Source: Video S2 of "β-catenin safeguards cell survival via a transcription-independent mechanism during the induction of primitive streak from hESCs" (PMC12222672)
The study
The authors differentiate human embryonic stem cells (hESCs) in culture, first to primitive streak-like cells and then along a cardiac protocol, and test what β-catenin does in this process using CRISPR/Cas9 knockout lines and lentiviral re-expression of full-length or truncated β-catenin.

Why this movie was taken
It belongs to the experiments asking which forms of β-catenin allow knockout cells to go through differentiation. The cells are β-catenin-knockout H1 hESCs (line β-cat-/- -1) expressing full-length β-catenin, at day 15 of the cardiac protocol (CDM3 medium with the WNT activator CHIR99021 for 48 h, then the WNT inhibitor IWR-1 on days 3 and 4, then CDM3 alone). Single panel, transmitted light (it looks like phase contrast; the paper does not say), no fluorescent marker. 46 frames, 640 by 480 pixels; no scale bar or clock is seen in the first and last frames, and frame interval and magnification are not given.

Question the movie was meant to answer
What do these cells look like at day 15 of the protocol, and what, if any, movement is seen in the culture?

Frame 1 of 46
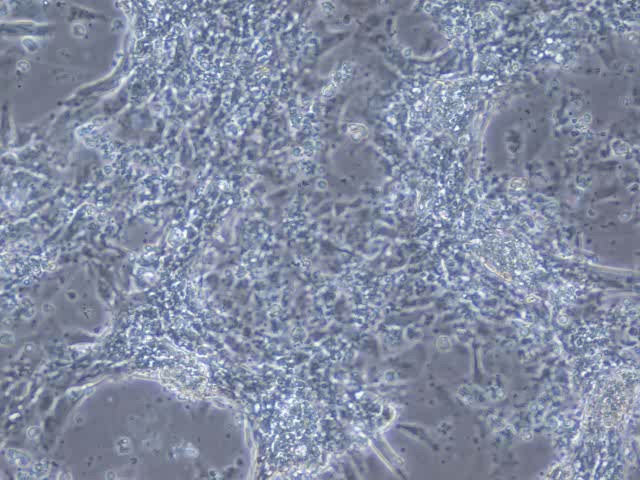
These β-catenin-knockout hESCs carry full-length β-catenin again, and by day 15 they have built a dense, probably multilayered tissue of thick, branching cords. β-catenin normally does two jobs: it links cadherins through α-catenin to actin at cell junctions, and it works with TCF/LEF factors to switch on WNT target genes. CHIR99021 blocks GSK3, so β-catenin escapes destruction and can drive primitive streak and mesoderm genes; IWR-1 then stabilises Axin and lowers WNT signalling, which in other hESC cultures lets mesoderm become cardiac. The full-length protein could restore both jobs, and the test is whether the rescued cells reach a working cardiac state. If they do, calcium cycles should shorten sarcomeres and electrically coupled cells should pull together, moving the tissue rhythmically.

The cells are crowded and bright in the cords, while thinner, elongated cells lie between them and reach into sparsely covered spaces. Smooth, inward-curving tissue margins and straight cell strands around these spaces suggest that the sheet holds together under tension, as expected of working junctions. Scattered round bodies are probably dead or detached cells. Morphology alone cannot identify cardiomyocytes, and one still frame cannot show beating, so contractile state remains open.

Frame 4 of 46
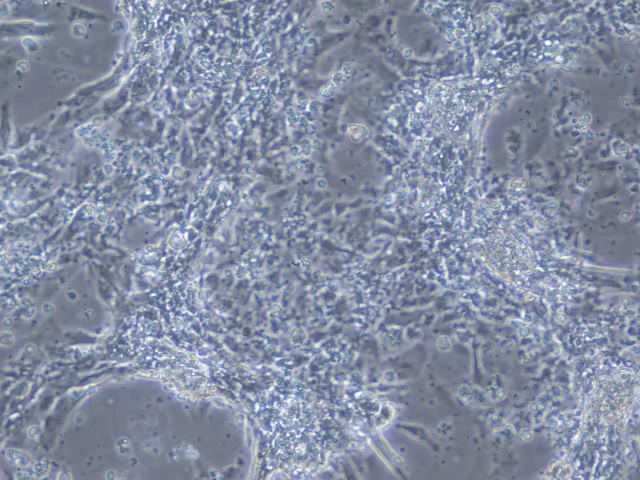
The dense tissue deforms for the first time, and it does so across much of the culture at once, the first sign that these rescued cells may generate contractile force. Cells keep the same arrangement in frames 1 and 2, are about halfway displaced in frame 3 and fully displaced in frame 4. The cord between the two compact mounds shifts, and so do the cords across the quieter central sheet; the tissue strand at the neighbouring open space is drawn toward the lower mound and looks straighter. Shifts reach up to about half the width of a round body. The isolated round bodies in the open spaces stay put, so drift of the whole culture is an unlikely cause.

If these are cardiomyocytes, a calcium rise would probably be shortening their sarcomeres, with cell junctions passing the pull to neighbours that may not contract themselves. The tissue has not yet returned to its starting shape, so neither a full contraction–relaxation cycle nor a rhythm is shown. Without a known frame interval, slower actomyosin-driven movement also remains possible.

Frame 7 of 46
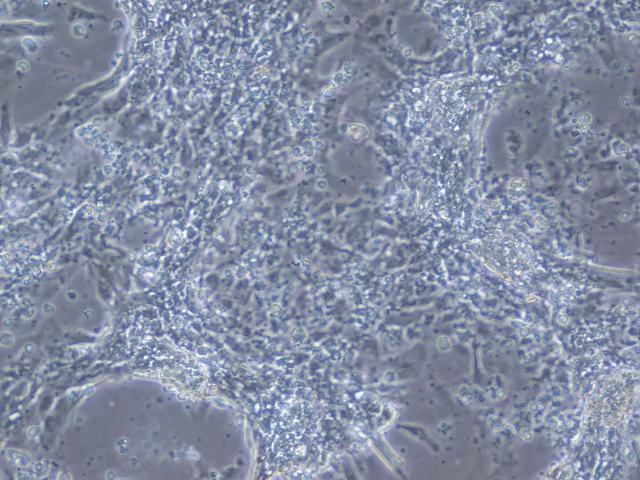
The tissue now relaxes, the first sign that the earlier deformation is reversible, and it does not let go everywhere at once. In frame 5 the cord between the two mounds and the strand beside the open space have already recovered nearly halfway, while the cord across the quieter central sheet is still almost fully pulled in. By frame 6 the strand has slackened into a curve and nearly all regions are close to rest, which they keep in frame 7. The hooked margin of the compact mound beside the lower sparse area changes shape over the same steps, while isolated round bodies hardly move, so force seems to be released inside the connected tissue rather than the culture drifting.

A pull and release favour cardiomyocyte-like contraction over one-way actomyosin remodelling. Probably SERCA and the sodium–calcium exchanger lower cytosolic calcium, crossbridges detach, and stretched matrix and cell junctions recoil. The staggered release could mean that activity spreads through gap junctions, or that regions differ in how long they contract. This resembles one contraction–relaxation cycle, but rhythm needs repeats.

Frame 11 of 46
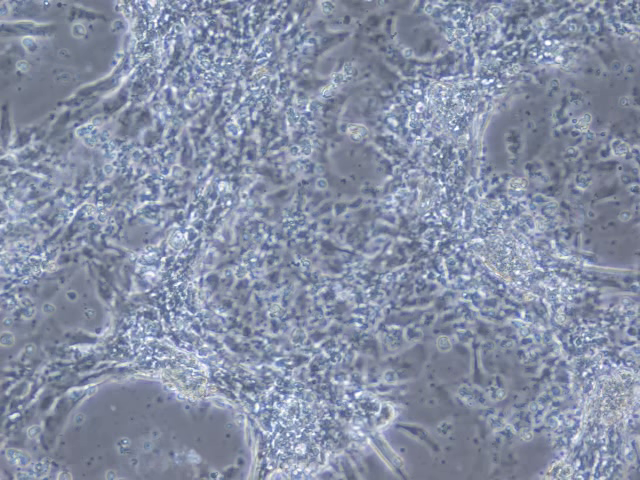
The tissue pulls a second time, so the earlier contraction and release now look like part of a repeating cycle. It stays nearly still through frames 8 and 9. By frame 10 the strand beside the open space straightens again, and in frames 10 and 11 cells of the cord between the two mounds shift against one another. Bright edges on both mounds also fade or change shape, probably because the thick tissue tilts or bulges out of focus. The hooked margin further away is rounder too, while isolated round bodies beside the cord hardly move.

A quiet pause followed by a quick repeat at the same sites favours electrically triggered cardiomyocytes over slow actomyosin remodelling. Pacemaker-like cells are probably depolarising again, with calcium entry triggering further release from internal stores. The first shift appeared at frame 3 and this one at frame 10, about seven frames apart, but a single interval cannot establish a steady rhythm. Relaxation from this second pull is not yet visible.

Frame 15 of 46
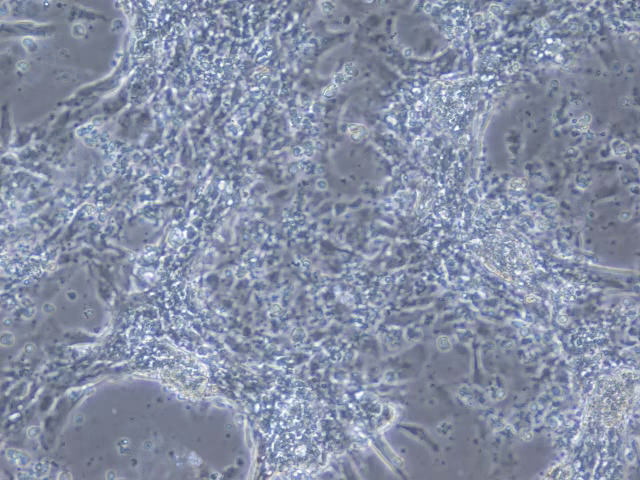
The tissue relaxes from its second pull, so the movie now holds two full contraction–relaxation cycles. It is still fully pulled in at frame 12, begins to let go in frame 13 and is nearly back at rest by frame 14. As before, the cord between the two mounds leads this release. The strand beside the open space is curved again, the lower mound's edge sharpens and the distant hooked margin reopens, while isolated round bodies keep their places. This recovery supports elastic recoil of the thick tissue rather than lasting rearrangement of its cells.

The first release was nearly complete at frame 6, so release repeats after about eight frames and onset after about seven. The difference may not be biological, because frames 11 and 12 are almost identical and may be one repeated exposure. This fits one pacemaker-like source driving a fairly regular beat, with calcium probably cleared again and the cells repolarised before the next trigger. Little moves in frames 14 and 15, consistent with a resting interval. Two cycles still give only a provisional rhythm, and without the frame interval the beating rate cannot be stated.

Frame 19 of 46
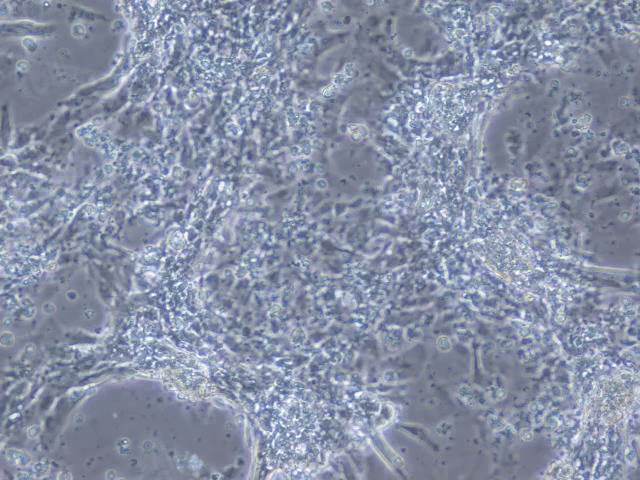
The tissue stays relaxed through frames 15 to 17, begins a third pull in frame 18 and is fully pulled in by frame 19. In frame 18 the cord between the two mounds has already shifted more than halfway, while tissue at the far side of the culture has barely started. By frame 19 the strand beside the open space is straight, the lower mound's edge has dimmed and the distant hooked margin has rounded up. Isolated round bodies keep their places. The same sites moving the same way after a quiet pause strengthen the case for electrically triggered, coupled cardiomyocytes, with calcium release probably shortening sarcomeres across connected tissue.

The onsets now fall at about frames 3, 10 and 18, roughly seven and eight frames apart. The quiet pause is almost the same both times; the extra frame lies in the second contraction, where a frame may be repeated. At this sampling the beat is therefore close to regular, as expected if one group of pacemaker-like cells sets the rhythm. The early shift of the cord between the mounds matches its early release in both earlier beats, so contraction may begin there and spread.

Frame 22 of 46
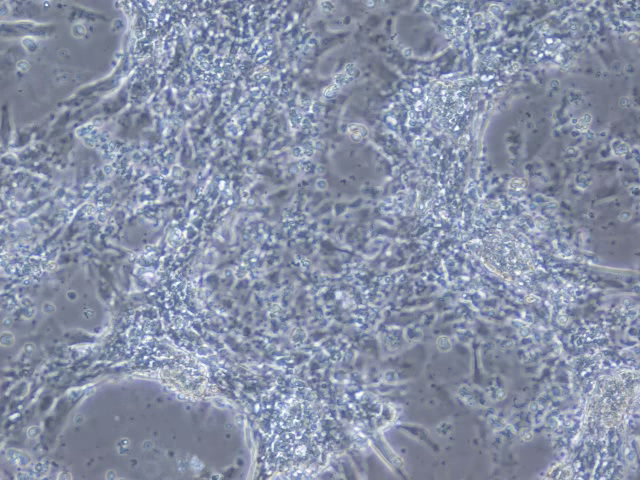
The tissue relaxes from its third pull, completing a third contraction–relaxation cycle. It is still mostly pulled in at frame 20, though the cord between the two mounds is already easing. By frame 21 the strand beside the open space has slackened into a curve, the edge of the lower mound is sharpening again and the distant hooked margin is reopening. Frame 22 looks fully at rest, while isolated round bodies keep their places. The cord cells return close to their earlier arrangement, again pointing to elastic recoil.

The pulled state lasts about two to three frames in each beat, and the pauses before the second and third pulls were nearly equal. This would fit cardiomyocytes in which the action potential and calcium transient set how long each contraction lasts, while slow pacemaker depolarisation sets the wait for the next. Such coarse sampling cannot resolve small differences in duration. The repeated early release of the same cord shows that the sites do not move in perfect unison, but not whether electrical spread or different contraction kinetics causes the offset.

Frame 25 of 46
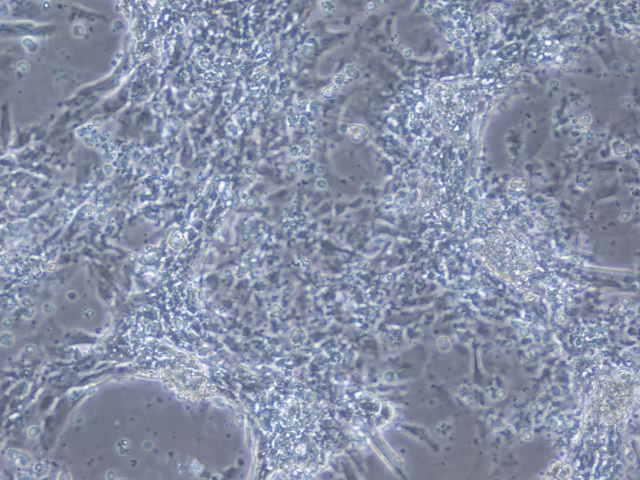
The tissue contracts a fourth time, after a short rest. It stays relaxed through frame 23. In frame 24 only a slight shift has begun, mainly in the cords around the two mounds; tissue at the far side of the culture has not moved. By frame 25 the whole connected tissue is pulled in: the strand beside the open space has straightened, the lower mound's edge has dimmed and the distant hooked margin has rounded up, while isolated round bodies keep their places. Relaxation from this beat is not yet visible.

Onsets now fall near frames 3, 10, 18 and 24, so the intervals are about seven, eight and six frames. The beat clearly recurs, and its variation is only a frame or so, close to what this sampling can resolve. Pacemaker-like cells may reach threshold after slightly variable delays; uneven frame timing remains possible. Frame 24 appears to catch the contraction as it starts, again around the mounds. This favours a trigger on that side spreading to the rest. In other stem-cell-derived cardiac sheets, however, contraction did not always start in the order of electrical excitation (PMC7511828).

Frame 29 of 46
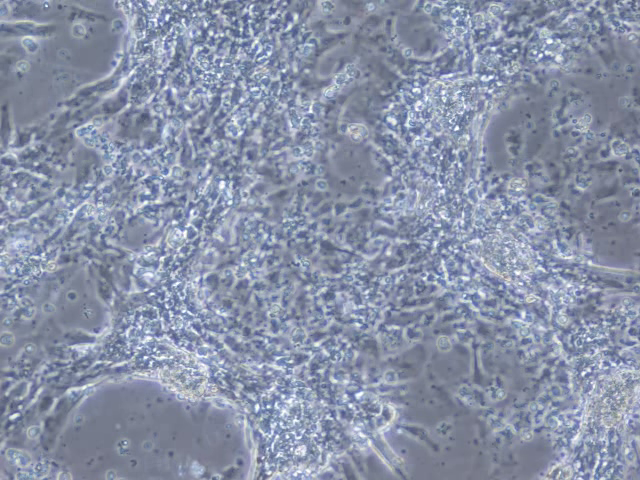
The tissue relaxes from its fourth pull, completing a fourth contraction–relaxation cycle. It stays pulled in through frame 26, though the cord between the two mounds has begun to ease, and is mostly released by frame 27. Frame 28 looks the same as frame 27 and is probably a repeat; by frame 29 recovery is nearly complete. The strand beside the open space is curved again and the distant hooked margin has reopened, while isolated round bodies keep their places. No fifth pull is evident by frame 29.

This contraction held for about two frames, within the range of the earlier ones, although the rest before it was the shortest so far by somewhat less than a frame. In heart cells generally, a shorter rest tends to shorten the next action potential and can weaken the beat, because calcium release has less time to recover. The pull was slightly smaller than before, but the difference is under a tenth and the true peak may have fallen between frames. That supports a repeatable contraction, with any effect of the shorter rest too small to establish here.

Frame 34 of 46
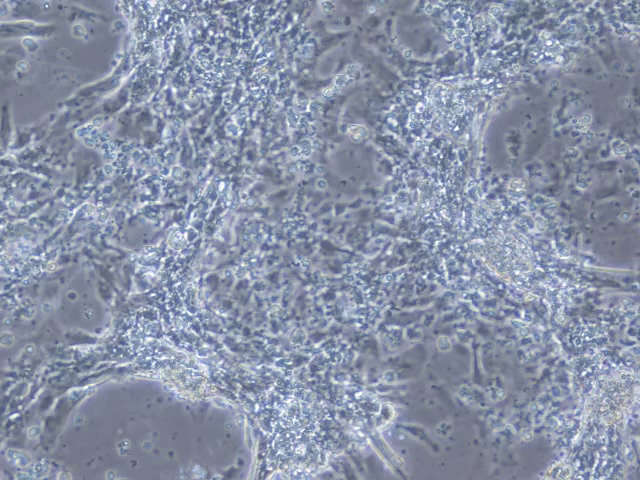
The tissue contracts a fifth time after its longest wait so far, so the trigger still works but is slower to return. It stays relaxed through frame 33. In frame 34 the whole connected tissue is pulled in: the strand beside the open space is straight again, the distant hooked margin has rounded up and the lower mound's edge has dimmed. Cells in the cord above the large cell-free space shift too, while isolated round bodies keep their places. Relaxation from this beat is not yet visible.

Onsets now fall near frames 3, 10, 18, 24 and 34, giving intervals of about seven, eight, six and nine frames. The extra time lies mostly in the rest, even allowing for one probably repeated frame. Beat-rate variability is known in hESC-derived cardiomyocytes (PMC6773847), and pacemaker-like cells here may have depolarised more slowly or reached threshold late by chance; five beats cannot separate these. The pull looks similar in extent to earlier ones, so the longer rest brings no obvious strengthening. Calcium stores had probably refilled enough before each beat, although subtle differences would be missed here.

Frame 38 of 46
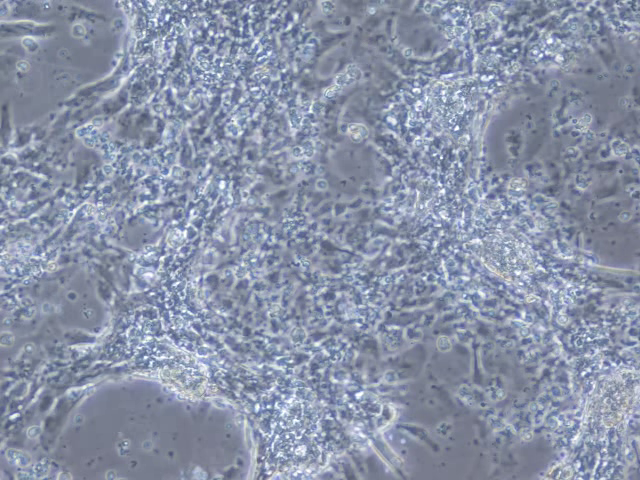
The tissue relaxes from its fifth pull, completing a fifth contraction–relaxation cycle. It is fully pulled in at frame 35, more than halfway released in frame 36 and back at rest by frame 37, a shape it keeps in frame 38. In frame 36 the cord between the two mounds and the lower mound have recovered furthest, while the cord across the central sheet lags. The lower mound's edge sharpens again and the distant hooked margin reopens, while isolated round bodies keep their places. No sixth pull is evident by frame 38.

This contraction lasted a little over two frames, close to the earlier ones, although it followed the longest wait. Contraction length therefore varies less than the pause between beats at this sampling. That again fits cardiomyocytes whose action potential and calcium removal, probably by SERCA and the sodium–calcium exchanger, time each contraction, while the pacemaker sets the wait. In heart cells generally, a longer rest can lengthen the next action potential, but a modest effect would be missed here.

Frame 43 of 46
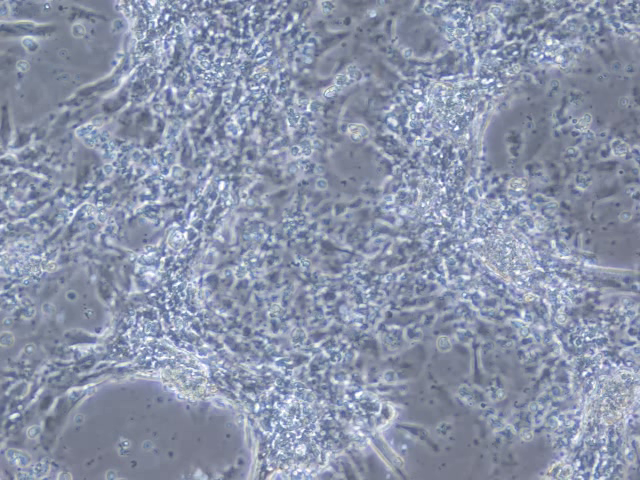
The tissue contracts a sixth time at frame 43, after resting through frame 42. In that step cells in the cord between the two mounds shift against one another, the lower mound's edge dims, the strand beside the open space straightens and the distant hooked margin looks rounder again, while isolated round bodies keep their places. The cord between the mounds is already almost fully displaced, whereas regions further away still have some way to go. Relaxation from this beat is not yet visible.

Onsets now fall near frames 3, 10, 18, 24, 34 and 43, giving intervals of about seven, eight, six, nine and nine frames. The last two waits are alike and longer than the first three, so the ten-frame-scale variation looks more like a modest slowing than one skipped or badly timed beat. Pacemaker-like depolarisation may have slowed during filming, perhaps through cooling or other changes outside the incubator, which the movie cannot test. Frames 41 and 42 are almost identical, so one frame of the last wait may be a repeat, and five intervals are too few to prove a trend.

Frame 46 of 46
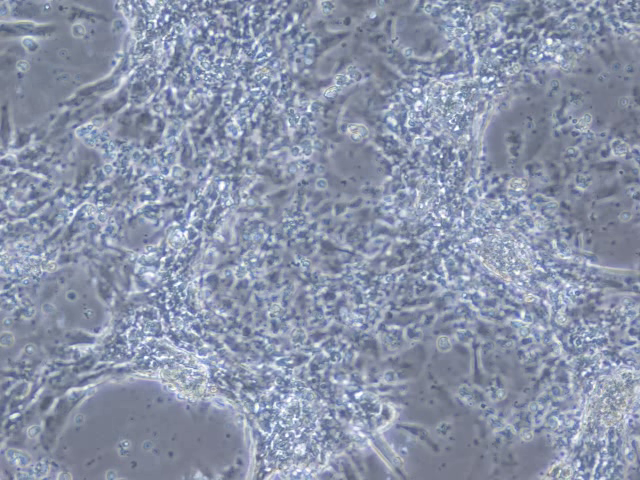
The tissue holds its sixth pull and then begins to relax as the movie ends. It stays pulled in through frame 45, with frame 44 nearly identical to frame 43 and probably a repeat. Only in frame 46 does it let go, and it is still roughly halfway: the cord between the two mounds has recovered furthest, while the far cord remains mostly pulled in. Isolated round bodies keep their places. The sixth cycle is therefore not seen to its end, although its course so far matches the others.

Across the movie, the same connected regions pull and recover repeatedly, with short contractions and longer rests. This strongly suggests that knockout cells expressing full-length β-catenin can produce beating cardiomyocytes by day 15, although no cardiac marker or calcium signal confirms it. Not every cell need contract, since neighbours may be passively pulled. Full-length β-catenin can serve both WNT transcription and cadherin junctions, but plakoglobin can also link cadherins to α-catenin (PMC12456414), so a coherent pull does not by itself show that rescued junctions carry the force. Only comparison with unrescued and truncated-form cultures can show which role is needed.

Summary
Knockout hESCs expressing full-length β-catenin have formed a dense, connected tissue by day 15, and much of it contracts and relaxes repeatedly. Pulls begin near frames 3, 10, 18, 24, 34 and 43. The first five are released by about frames 6, 14, 21, 27 and 37; the sixth is only about half released when the movie ends at frame 46. During a pull, nearly half of the field shifts, by up to about half the width of a round body: a strand beside an open space straightens toward the lower mound, cord cells shift, the lower mound's edge dims and a distant hooked margin rounds up. After each completed beat the tissue recoils close to its resting shape, while isolated round bodies stay in place, which argues against drift.

Probably, pacemaker-like cells depolarise, calcium release shortens sarcomeres, and cell junctions pass force to neighbours; calcium removal then allows recoil. None of these molecular steps is visible. Intervals of about seven, eight, six, nine and nine frames suggest a fairly regular beat that may slow in the second half. The surrounding architecture hardly changes, so this is reversible force generation rather than migration or growth.

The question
The culture consists of thick, branching, probably multilayered cords and compact mounds, with elongated cells and sparse spaces between them. Its movement is recurrent contraction and relaxation of the connected cords, seen as five complete cycles and a sixth that is cut off during relaxation. Frames 1, 22 and 42 show the relaxed state, and frames 4, 11, 35 and 45 the pulled state; the sequences around the six onsets show the timing.

The movie answers the descriptive question clearly, except for beating rate, because the frame interval is unknown. The authors label it as beating cardiomyocytes, and the movement fits that, but without cardiac markers or calcium imaging the movie alone does not prove cell identity. Their movie of H1 cells at day 10 also shows regular back-and-forth motion, about every six to seven frames, so the rescued cells do what cells of the parental line do. The days and possibly the frame timing differ, so rates should not be compared. The movie only partly addresses β-catenin's role: unrescued and truncated-form cultures are needed, especially because plakoglobin can also link cadherins to α-catenin (PMC12456414).

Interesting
1. The time between onsets ranges from about six to nine frames, and the last two intervals are the longest, while each contraction lasts about two to three frames. The pacemaker may slow during filming, or the rhythm may simply vary, as hESC-derived cardiomyocytes do in other work (PMC6773847). Confidence is low to moderate, because there are only five intervals and a few frames (12, 28, 42 and 44) look like repeats. Fast timestamped calcium or voltage imaging over a longer period would decide.

2. Separated sites move nearly together, but the cord between the two mounds leads and the cord across the central sheet follows by roughly 0.4 of a frame. The lag appears in most onsets and in every release that can be compared. Activity may spread from the mound side, or regions may contract with different speed; contraction need not follow the order of electrical excitation (PMC7511828). Confidence in the lag is fairly good, in its cause low. Calcium imaging with contraction blocked by blebbistatin, then with gap junctions inhibited, would separate these.

3. Movement is concentrated in the cords and mounds, while the thinner central sheet and the elongated cells in sparse areas hardly move. The culture may mix cardiomyocytes with stromal-like cells, or thin cells may simply move too little to detect. Confidence is low about the cause. Motion mapping followed by troponin T, vimentin and β-catenin staining of the same field would test both identity and whether uneven rescue explains the pattern.

